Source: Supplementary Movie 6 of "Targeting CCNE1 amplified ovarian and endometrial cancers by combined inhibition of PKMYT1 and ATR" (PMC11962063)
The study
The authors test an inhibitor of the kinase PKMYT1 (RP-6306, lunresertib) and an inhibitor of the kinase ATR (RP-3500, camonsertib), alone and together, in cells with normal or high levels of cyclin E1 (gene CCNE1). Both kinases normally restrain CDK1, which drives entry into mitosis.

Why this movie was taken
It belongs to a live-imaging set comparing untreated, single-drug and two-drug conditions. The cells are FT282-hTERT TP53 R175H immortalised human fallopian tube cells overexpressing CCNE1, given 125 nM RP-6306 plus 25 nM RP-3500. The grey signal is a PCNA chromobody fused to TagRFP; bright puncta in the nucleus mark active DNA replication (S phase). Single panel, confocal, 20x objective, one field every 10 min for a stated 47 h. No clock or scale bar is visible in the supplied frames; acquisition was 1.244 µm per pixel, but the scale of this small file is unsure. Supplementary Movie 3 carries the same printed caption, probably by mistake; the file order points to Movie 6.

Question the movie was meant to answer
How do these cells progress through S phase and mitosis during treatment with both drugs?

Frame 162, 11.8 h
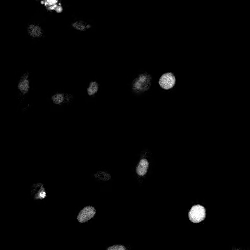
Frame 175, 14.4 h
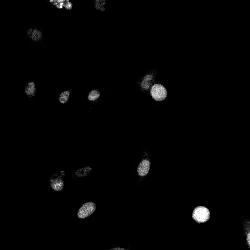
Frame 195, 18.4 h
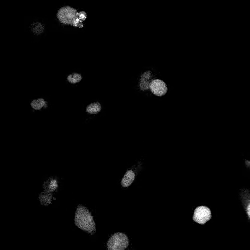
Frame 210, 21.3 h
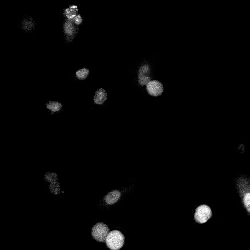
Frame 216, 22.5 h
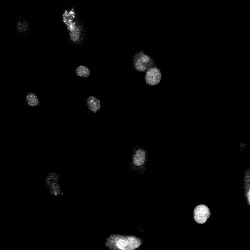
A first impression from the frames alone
Nuclear signal disperses well before the cell rounds. Seen: PCNA spreads through a tapered, unrounded cell at 17.4-17.6 h. The cell stays tapered at 18.4 h, rounds at 18.8-19.4 h and is a full sphere only by 19.9 h, about 1.5 true hours or more later. Other entries here round first, around a still-bright nucleus. Known: PKMYT1 acts mainly on cytoplasmic CDK1, so its loss would predict early cytoplasmic events such as rounding, not the reverse. Inference: nuclear and cortical mitotic programmes may come apart in some cells, through partial CDK1 activity, or the nuclear envelope may rupture in interphase before mitosis. The notes treat this only as delayed rounding.

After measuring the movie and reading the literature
Slow rounding after nuclear breakdown, one cell
One drug-treated cell released its nuclear PCNA signal into the cell body within 10 minutes but took more than 90 minutes to become a ball; a shorter version of the same order was seen in 7 of 17 other mitotic entries of cyclin E-high cells, so slow completion of ordinary mitotic rounding is the likeliest reading, with its cause untested.

The tests that would settle this claim, a lamin or import reporter, a membrane marker and a CDK1 sensor, cannot be run on a single PCNA channel. What follows separates what is seen from what is inferred.

Seen, in one cell: after removing repeated frames, nuclear PCNA spreads through an angular body between true frames 155 and 156. Area rises from 257 to 356 px with total signal little changed. The outline re-elongates at frames 161-162 (axis ratio 0.64) and shifts about 22 px in three frames, while a reference sphere hardly moves. The axis ratio reaches only 0.83 by frame 165, when a neighbour already touches it; by eye it is a sphere at 169-171. The delay therefore exceeds 90 min, and is perhaps 130-150 min. The supplied clock is wrong, since 283 unique frames span the whole file.

The order is not unique. A non-round dispersed stage appears in 7 of 17 other entries of cyclin E-high cells: 1 of 4 in this movie, 2 of 2 in Movie 3, 2 of 2 in Movie 4 and 2 of 9 in Movie 5. Measured examples take 20-60 min to round. Movie 4 has ATR inhibitor alone, so PKMYT1 inhibition is not required. In wild-type cells the count is 0 of 8 untreated and 1 of 13, marginal, with both drugs. These counts are unblinded and by eye. Without an untreated cyclin E-high movie, genotype and drug cannot be separated.

Against my reading: 10 of 17 other cyclin E-high entries lack the stage; none of the 38 other entries is as slow or re-elongates; the delay is about 1.5-3 times the slowest comparator; a bright core fades over 50 min; total signal keeps rising. Against the reader's reading: the dispersed body is only 1.1-1.4 times its later size, so retraction may have preceded dispersal. The earlier edge is invisible.

The nearest opened paper shows rounding starting before and ending after envelope breakdown, slowed when Ect2 is lost. WEE1 inhibition enlarging G2 adhesions is a possible, untested cause. The converse, rounding without breakdown, follows cyclin B depletion. The source paper plots S-phase NEBD in Fig. 5C, but I found no timing of rounding in what I read.

Commitment: ordinary breakdown with slow completion of rounding, about 0.7; interphase rupture, about 0.1. What is left as new is one unusually slow cell. The interest is low unless it repeats with lamin and membrane markers.

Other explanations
1. Partial or unstable CDK1 activity, so NEBD comes without full adhesion/cortex remodelling: 0.15. For: re-elongation, long delay; WEE1 inhibition in G2 enlarges adhesion area (PMC6122981). Against: 0 of 34 other events as slow. Untested: no CDK1 or adhesion marker. It overlaps with the main explanation as a cause of slowness.
2. Interphase nuclear-envelope rupture, mitosis later: 0.10. For: core persists about 50 min, gradual mixing, no obvious replication foci. Against: no re-import, one-frame jump, dispersed state continuous into the sphere. Untested: no lamin or import reporter.
3. Neighbour overlap makes the tapered outline: 0.02. Outline isolated through i162; contact affects only the late timing.
4. Drift, focus or repeats: 0.03. Reference sphere moves 4 px or less; duplicates removed. Focus may explain the rising total.
5. Dying cell: low, not excluded. Smooth and unblebbed through about i175.

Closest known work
Nearest opened: PMC3763371 (by keyword). Rounding starts before NEBD and finishes after; Ect2 loss slows it to about 31 min. Same: late completion relative to NEBD. Left as new: only a longer delay (over 90 min), with re-elongation, in one drug-treated CCNE1-OE cell.
PMC6122981 (opened): WEE1 inhibition in G2 enlarges adhesions; blocking adhesion remodelling impairs rounding. Differs: other inhibitor, no NEBD-to-sphere delay in passages read.
PMC9106588 (opened): kindlin that CDK1 cannot phosphorylate blocks rounding. Differs: engineered mutants.
PMC11980681 (opened): cyclin B-depleted cells round without NEBD, the converse.
PMC6756125 (opened): CDK1-AF gives early NEBD; shape order not found in passages read.
PMC9046089 (opened): PKMYT1 inhibition, same cell line, NEBD counts; rounding order not found in passages read.
PMC5778756 (listing only): flat mitotic cells; not opened.

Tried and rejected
Area-jump NEBD detection mostly returned divisions, overlaps and dying cells. Sphere-onset detection missed events and needs an eventual sphere; the counts of 17 CCNE1-OE and 21 WT entries were made by eye from the displayed strips (first 18 rows only for Movies 1, 2 and 5), unblinded, leaving out ambiguous rows. They are descriptive, not frequencies, and no statistics are claimed. One Movie 5 comparator (i134) tracked the wrong object; its taper is scored only by eye in a check. An earlier statement that the order is common and that the delay is 2-5 times comparators was too strong and is corrected. Backtracking showed no obvious replication foci (CV about 0.14-0.20), so S-phase entry is neither shown nor excluded. Checks were empty scripts.

